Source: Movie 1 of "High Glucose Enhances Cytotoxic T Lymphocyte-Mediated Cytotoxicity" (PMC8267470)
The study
The authors culture CD8+ T cells in normal or high glucose, or take them from control and streptozotocin-diabetic mice, and test their functions as cytotoxic T lymphocytes (CTLs), including killing of target cells in 3D collagen.

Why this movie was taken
It is the target-only condition of the 3D killing assay, with no CTLs added. The cells are EG7-pCasper, a mouse lymphoma line stably expressing the apoptosis reporter pCasper, a GFP-RFP FRET pair. Live cells appear yellow, apoptotic cells green, and dead cells lose all fluorescence. Cells are embedded in type I bovine collagen (2 mg/ml) in a 96-well plate. FRET and GFP channels are overlaid in a single panel; the grey cell outlines suggest a transmitted-light image as well, but this is not stated. High-content imager, 20× objective, 37 °C, 5% CO2, one frame every 10 min for 24 h (145 frames). No scale bar or clock is visible in the frames seen.

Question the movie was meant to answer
How do the target cells behave, in number, arrangement and reporter colour, when imaged for 24 h without CTLs?

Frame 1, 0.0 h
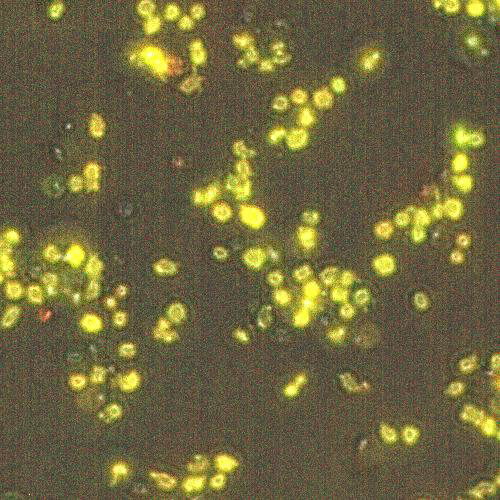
These are EG7 lymphoma cells, ovalbumin-expressing derivatives of the mouse T lymphoma EL4, suspended in a collagen I gel. Each carries pCasper, in which GFP and RFP are joined by a linker that caspases cut during apoptosis. While the linker is intact, GFP passes energy to RFP; once it is cut, FRET falls and GFP emission dominates. A cell whose membrane ruptures leaks the reporter and goes dark. CTLs would normally drive this sequence through perforin and granzymes or Fas ligand. With none present, the movie measures what the targets do alone: their spontaneous death, growth and movement over 24 h.

At the start the population is largely alive, as most cells are rounded and show the combined signal of uncleaved pCasper. Brightness differs widely between cells, probably from unequal expression and depth in the gel. A GFP-dominant cell in a small group at the right edge is a candidate for early apoptosis, and a few faint or non-fluorescent outlines are probably dead cells or debris, so baseline death is low but not zero. Cells sit singly, in pairs and in loose clusters or chains; some pairs may be recent daughters, but a single frame cannot separate division from uneven seeding or aggregation.

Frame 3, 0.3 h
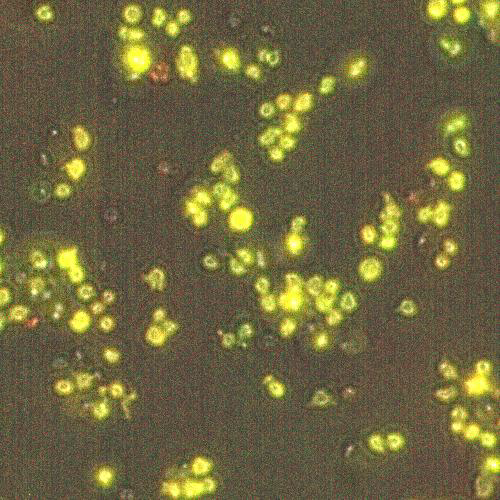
The EG7 cells are alive and active: over 20 minutes they change shape and swap neighbours inside their clusters without CTLs to provoke them. The whole field has shifted together, so only movement relative to neighbours counts as cell behaviour. The isolated cell to the right of the central cluster goes from oval to pointed to nearly round with a small tip, and the loose chain near the top stretches and then regroups. Such speed suggests actomyosin-driven, amoeboid shape change, as in other lymphoid cells, which need little adhesion to collagen.

One large round cell just above the central cluster stays single at 10 minutes, then two smaller touching cells occupy its place. This is probably cytokinesis, though a neighbour arriving from another depth could look similar.

Most cells still show uncleaved pCasper, with no wave of apoptosis. The GFP-dominant candidate near the right edge still fluoresces but looks less GFP-dominant and blurred, so my earlier suggestion of early apoptosis is weaker.

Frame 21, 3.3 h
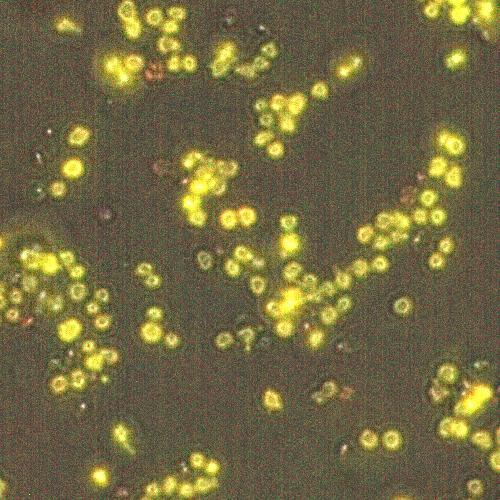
The EG7 cells are dividing and migrating, and their apoptosis reporter stays largely uncleaved. The large round cell beside the left-central cluster becomes two touching, similarly sized cells by 0.8 h, and both are still there at 3.3 h. This is strong evidence for mitotic rounding followed by cytokinesis. A second large round cell, just above the central cluster toward the right-hand chain, is likewise replaced by a lasting pair, so division is probably adding cells to the chain.

Other cells crawl. At 1.8 h one at the edge of the left-central cluster stretches a long, thin process toward the upper cluster, then shortens by 2.3 h as the group gathers closer. Probably actomyosin contraction pulls a trailing uropod forward, but the process could be leading.

Clusters therefore change through both proliferation and movement. The former GFP-dominant candidate's position now holds two bright cells with combined signal, so early apoptosis there looks unlikely. The dim, reddish remnants barely move, consistent with dead cells or debris.

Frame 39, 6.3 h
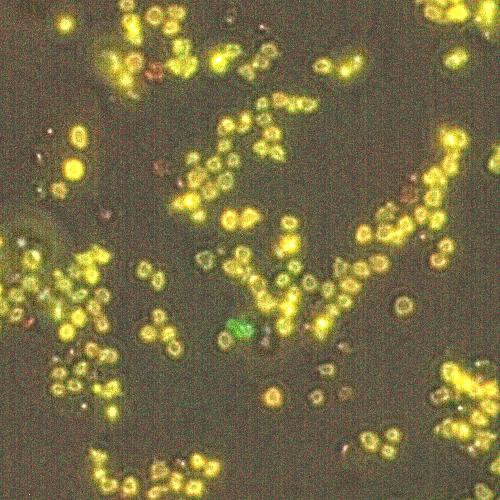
An EG7 cell dies by apoptosis with no CTL present, the first clear case in this movie. Left of the central chain, a dim, irregular cell with a short tail still shows weak combined signal at 3.3 h and 3.5 h. By 3.7 h its place holds a compact, bright, GFP-dominant cell, as expected when executioner caspases cut pCasper's linker and unquench GFP. The switch falls within one 10-minute interval, fitting the all-or-none caspase activation known in other cells. From 4.8 h it spreads into a lumpy, dimmer patch, probably blebbing or early secondary necrosis, but it keeps its fluorescence, so most reporter has not leaked out. Its immediate neighbour stays uncleaved.

Births outpace this death. The large cell in the small group left of the corpse is replaced by two by 3.8 h, a large cell in the left cluster by two by 5.8 h, and the right-hand cell of the lower-right pair by two smaller cells by 5.7 h, all probably divisions. The left-central cluster also loosens, and its cells reach the upper cluster, probably by crawling.

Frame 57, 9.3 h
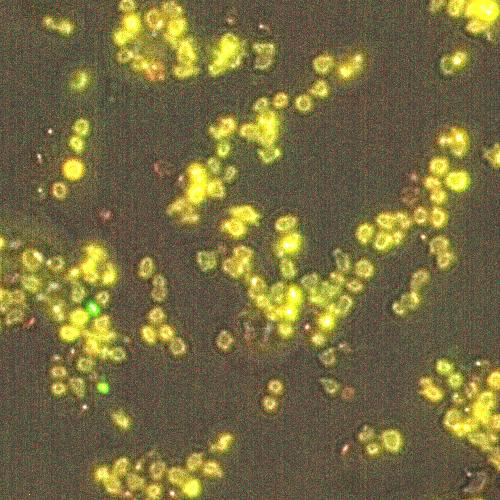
The first apoptotic EG7 cell completes its death by secondary necrosis. Its cleaved reporter is faint by 6.8 h and essentially gone by 7.0 h, leaving a non-fluorescent remnant, as expected once the membrane fails and the protein leaks out. Cleavage to loss took just over 3 h, with no phagocyte seen clearing it. The cell beside it remains uncleaved at 9.3 h, so the death did not spread.

A second clear apoptosis follows in the left cluster, where a cell is pale by 8.8 h and strongly GFP-dominant from 9.0 h. Below that cluster, a GFP-dominant body smaller than a cell appears by 8.5 h, where a bright cell had covered it; it may be an apoptotic fragment or a small cell.

One division appears to fail. The two daughters at the right of the lower-right pair lie side by side until 6.5 h, but by 6.7 h a single round cell with their combined area and reporter replaces them, and it stays single. They probably fused back by cytokinesis regression, which in other cells makes multinucleate cells (PMC4891019); nuclei are unlabelled here. Its partner becomes two at 8.0 h.

Other divisions hold: the isolated round cell below the right-hand chain and the large cell at upper left become pairs by 7.3 h, and the isolated cell below centre by 8.3 h. The upper central cells crawl into tighter, overlapping clumps, so their brightness probably reflects stacking.

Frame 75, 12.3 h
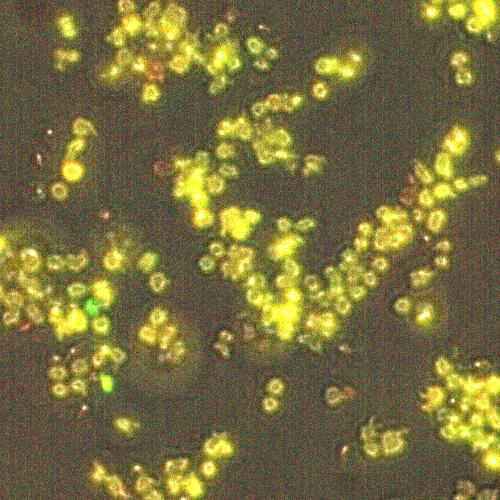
The apoptotic EG7 cell in the left cluster advances slowly, and no further cell clearly turns GFP-dominant. It widens and dims, probably swelling towards secondary necrosis, yet still fluoresces more than 3 h after cleavage, so the first cell's interval from cleavage to loss is not fixed. The small body below it stays compact and bright and becomes slightly less GFP-dominant. That is not how a cell advancing through apoptosis should behave, so its identity stays open.

Births continue: the irregular cell left of the central cluster is replaced by two round cells between 9.5 and 10.2 h, and they remain together at 12.3 h, as expected after cytokinesis. The single cell that re-formed from two daughters at lower right does not divide and by 11–12 h covers about a third more area than its mother did, fitting growth of a cell that kept both daughters' contents.

Uncleaved cells keep crawling. One leaves the upper central group by 10.3 h and stays apart, while the rest stretch into a line around 10.8 h and then regroup. Another leaves the top of the left cluster and blurs into a halo by 11.3 h, probably moving to another depth. Clusters therefore exchange cells in three dimensions, so brightness and apparent number partly reflect depth.

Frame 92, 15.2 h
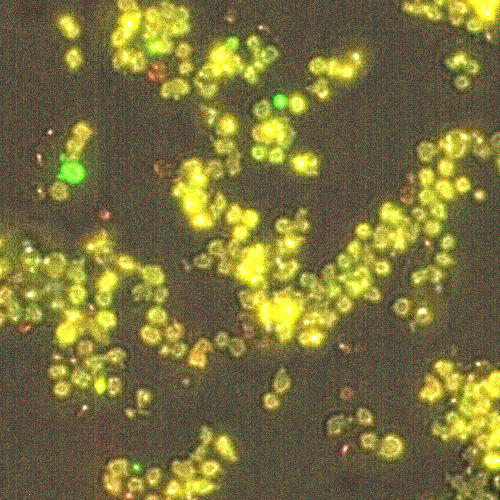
Spontaneous apoptosis picks up among the EG7 cells, still as scattered single-cell events. In the upper central chain, the middle of three cells, redder than its neighbours beforehand, cleaves its pCasper between 13.5 and 13.7 h and then stays round and GFP-dominant, while both neighbours remain uncleaved. In the far-left group a very bright cell begins to shift at 13.7 h, is strongly GFP-dominant by 13.8–14.0 h, and is broader with small bulges by 15.2 h, probably blebbing. A cell in the upper-left cluster also turns greenish at about 13.8 h, though overlapping neighbours obscure it. Two small GFP-dominant bodies appear at 13.7 h, one in the lower-left group and one at the edge of the upper central clump; either could be a fragment. This near-coincidence may be chance, or a brief stress shared across the well.

The older apoptotic cell in the left cluster fades by 12.8 h and is no longer detectable by 13.3 h, about 4 h after cleavage, fitting secondary necrosis. The small body below it steadily regains red signal. Since cleavage is irreversible, it is probably not an apoptotic cell.

Proliferation continues: below the left-central cluster, a large round cell is replaced by two between 14.2 and 14.7 h, probably by cytokinesis. Nutrient depletion could be raising the death rate, but that is a guess.

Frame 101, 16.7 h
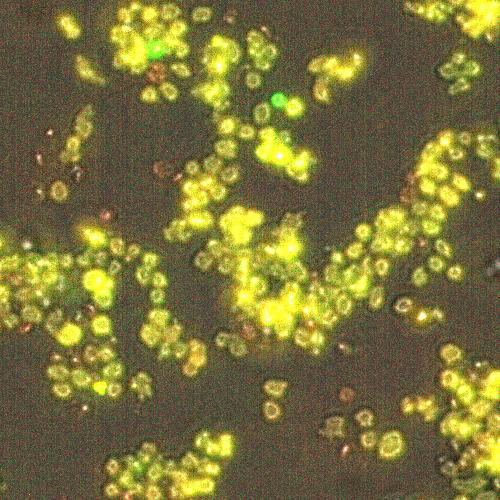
Secondary necrosis ends another spontaneous apoptosis, this time abruptly. The very bright far-left EG7 cell bulges but still holds its cleaved pCasper at 15.3 h, and by 15.5 h only a granular, non-fluorescent remnant is left. Its reporter disappears within one 10-minute interval, under 2 h after cleavage, fitting sudden membrane rupture rather than gradual fading; a sudden drop of both signals also marks secondary necrosis in other pCasper targets (PMC9043813). The apoptotic cell in the upper chain keeps its GFP signal about 3 h after cleavage, so time to rupture varies widely.

In the upper-left cluster, the already greenish cell becomes clearly GFP-dominant by about 16.0 h, a probable apoptosis, although overlapping neighbours obscure its onset. The small body below the left cluster now shows mostly combined signal.

Below the upper-left cluster, a large oval cell becomes two by 15.5 h, probably by cytokinesis. Motility also persists: a cell at the left-central cluster's edge extends outward, separates by 16.0 h and rejoins by 16.3 h.

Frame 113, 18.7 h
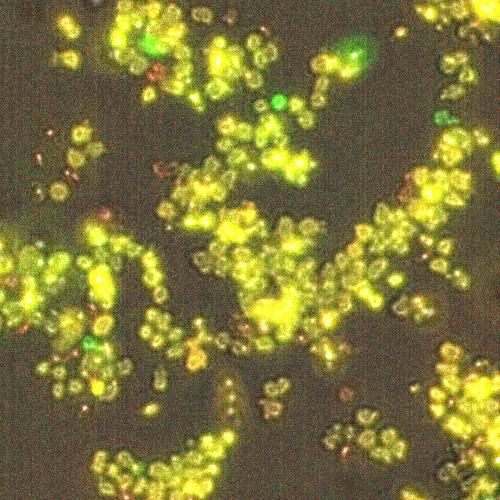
Spontaneous apoptosis continues among the EG7 cells, one cell at a time. At the upper end of the right-hand chain, a cell cleaves its pCasper by 17.3 h and is a dimmer, lumpy group of fragments by 18.2–18.7 h, probably from blebbing into apoptotic bodies. A reddish cell in the lower-left group becomes GFP-dominant by 17.8 h. A blurred cell in the upper-right group, at another depth, is GFP-dominant by 18.5 h. Adjacent cells mostly keep uncleaved reporter, and the upper-chain cell still holds its own about 5 h after cleavage.

A different kind of death may be starting beside the new lower-left apoptosis. A very bright, uncleaved cell suddenly spreads from 18.0 h into a broad, hazy patch of combined signal, while its total signal stays nearly unchanged to 18.5 h. Swelling or membrane failure without caspase cleavage would fit, although a move out of focus could look similar.

The giant cell right of bottom centre, which re-formed from two daughters at 6.7 h, covers about 1.7 times its mother's area by 17.7 h. At 18.0–18.3 h it splits into three cells rather than two. This is probably a multipolar mitosis, as known for cells that failed cytokinesis (PMC6721694), although no spindle is visible here.

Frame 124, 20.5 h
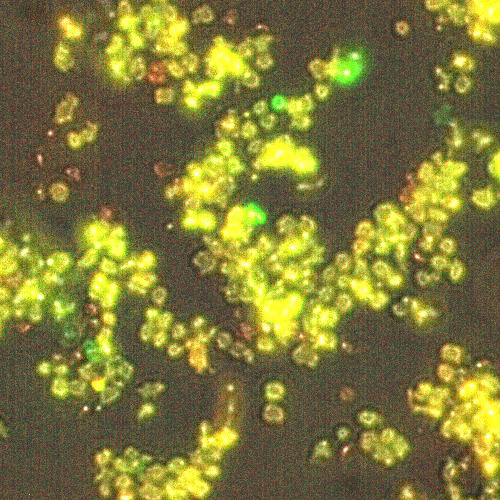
Two more EG7 cells die by spontaneous apoptosis, and one probably dies without it. At the edge of the central cluster, a bright cell looks slightly greener at 19.7 h, is clearly GFP-dominant by 19.8–20.0 h and lobed by 20.5 h, as expected when caspases cleave pCasper and the cell blebs. The cells touching it stay uncleaved. In the upper-right group, the bright neighbour of the blurred apoptotic cell probably cleaves its own reporter between 19.5 and 19.7 h: the GFP excess there nearly doubles in one interval while the red signal falls, which a change of focus alone would not do.

The hazy cell in the lower-left group fades from about 18.8 h and has lost nearly all signal by 20.5 h. GFP and FRET signals fall largely together, with no strong GFP-dominant phase, and a granular remnant stays in place. Parallel loss marks primary necrosis in other pCasper targets (PMC9043813), so this is probably a caspase-independent death.

Older deaths run their course. The fragments above the right-hand chain nearly fade out, about 3 h after cleavage, and the GFP-dominant cell in the upper-left cluster dims and is lost by 20.0 h. The upper-chain cell still holds its reporter after nearly 7 h. Most cells remain uncleaved and motile: the curved chain left of centre draws into a compact group.

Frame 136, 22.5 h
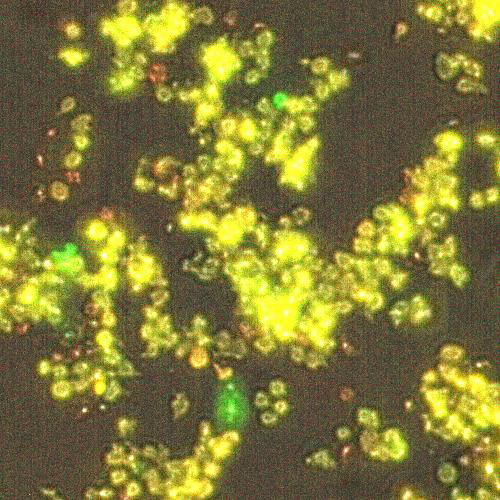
Spontaneous apoptosis continues among the EG7 cells, while division adds new ones. In the left cluster, a compact cell with cleaved pCasper appears by 21.5 h and is lobed by 22.5 h, probably blebbing. Below the central cluster, a broad, out-of-focus object shifts from dim, reddish signal to GFP dominance between 20.8 and 21.0 h, fitting caspase cleavage in a cell at another depth.

Earlier deaths end at different speeds. The central apoptotic cell sheds a small body at 20.8 h and is undetectable by 21.2 h, little more than 1 h after cleavage, probably by rupture, though neighbours could hide it. In the upper-right group about half the GFP excess disappears by 20.7 h and the rest by 21.7 h, as expected if the two apoptotic cells there rupture one after the other, each about 2 h after cleavage. The lower-left apoptotic cell is lost by 20.8 h, 3 h after cleavage. The upper-chain cell retains its reporter after nearly 9 h.

The isolated pair below centre, born by 8.3 h, becomes four cells: the lower sister divides at 21.0 h and the upper by about 21.7 h. The sisters thus divide within an hour of each other after a cycle of about 13 h. Uncleaved cells also crawl out around an old remnant left of the upper central cluster, without visibly clearing it.

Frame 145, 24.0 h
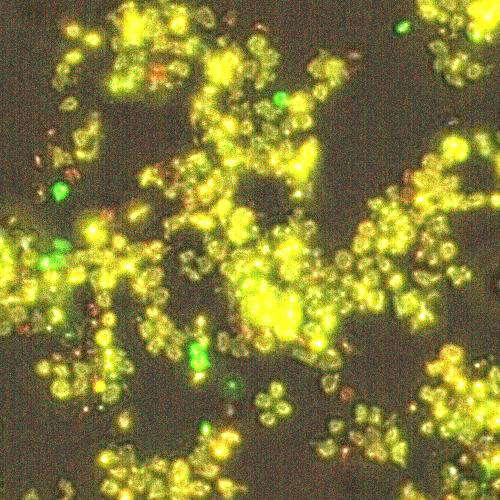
Spontaneous apoptosis becomes more frequent among the EG7 cells, still without CTLs. A round far-left cell becomes GFP-dominant between 23.0 and 23.3 h, a cell left of the old blurred corpse does so by 23.7 h and is lobed by 24.0 h, and an isolated upper-right cell starts to switch at 23.8 h and is GFP-dominant by 24.0 h. All three were intact cells with a redder signal than most of the population beforehand, so a red-shifted signal here marks cells that are alive but perhaps older or stressed, unlike the dim, shapeless reddish remnants. A blurred GFP-dominant patch in the bottom-right corner from 23.2 h is probably another apoptosis out of focus, and a small GFP-dominant body, perhaps a fragment, appears atop the bottom cluster at 23.7 h. Late nutrient stress is a possible cause.

The blurred corpse loses nearly all signal between 23.8 and 24.0 h, about 3 h after cleavage, fitting rupture. The upper-chain cell keeps its reporter after 10 h.

Most cells remain uncleaved and motile: one beside the old remnant trails a thin process at 23.0 h and touches the remnant again by 24.0 h. Without CTLs, the targets therefore divide, crawl and regroup over 24 h, with a low, late-rising background of apoptosis.

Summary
EG7 lymphoma cells in collagen sustain their own population. They divide, crawl and cluster, while a few die by apoptosis without CTLs. Uncleaved pCasper gives combined signal; caspase cleavage ends FRET and makes GFP dominant, and membrane failure then probably releases the reporter. At 0 h most cells were uncleaved, in singles, pairs and loose chains. Large round cells were replaced by lasting pairs from 0.5–0.7 h, and one isolated pair born by 8.3 h became four by about 21.7 h, a cycle of about 13 h. Cells also left groups and rejoined them, so growth and motility together turned loose chains into dense, multilayered clusters by 15–24 h.

The first clear apoptosis came at 3.7 h and ended with reporter loss by 7.0 h, fitting secondary necrosis. A second came at 9.0 h, and at least 13 more followed from 13.7 h, including three between 23 and 24 h. Neighbours usually stayed uncleaved. One bright cell instead lost both signals together from about 18.8 h, probably by primary necrosis. Cell number only about doubled, so more cells at risk probably do not explain the whole rise; nutrient depletion may contribute, but events are few.

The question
Without CTLs, the targets increase markedly: resolvable bright cells roughly double (about 105 to 220, an underestimate because cells overlap), and the fluorescent area grows from about 18% to 45% of the field. They merge into larger clusters and mostly keep combined reporter signal. A small minority becomes GFP-dominant: none convincingly at 0 h, one clear case at 6.3 h, a few at 15.2 and 18.7 h, and roughly half a dozen at 24.0 h.

The movie answers the question clearly for qualitative behaviour, but only partly for numbers. Overlap and depth hide cells, and corpses that lose their reporter escape an endpoint count. It supports a low, non-zero background of spontaneous death. It cannot by itself show how CTLs or glucose alter killing, which requires the companion conditions.

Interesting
1. At lower right, two daughters separated at 5.7 h and became one cell again by 6.7 h. It grew to about 1.7 times its mother's area and split into three at 18.0–18.3 h. Cytokinesis regression followed by a multipolar mitosis would explain this, and could generate aneuploid lymphoma cells. Confidence is good for the sequence, moderate for the cause. A histone label and a centrosome marker would test it.

2. Cleaved reporter was lost after about 1–4 h in most cells followed, sometimes within 10 minutes, yet one upper-chain cell kept it from 13.7 h to the end. Membrane rupture may be variably controlled, for example by NINJ1, which acts in secondary necrosis in other cells (PMC10657445). I am confident of the long retention, less so of the cause. A membrane-impermeant DNA dye and NINJ1 deletion would test it.

3. Of ten cells checked before they turned GFP-dominant, six were redder than about 70% of the population, while small GFP-dominant bodies later regained red signal. Red/green ratio may partly report reporter age, if RFP matures later than GFP, so that slow-cycling cells look redder; stress or acid-quenched GFP could also do it. Confidence is low to moderate. Separate donor and acceptor imaging, a translation block and a pH sensor would help.

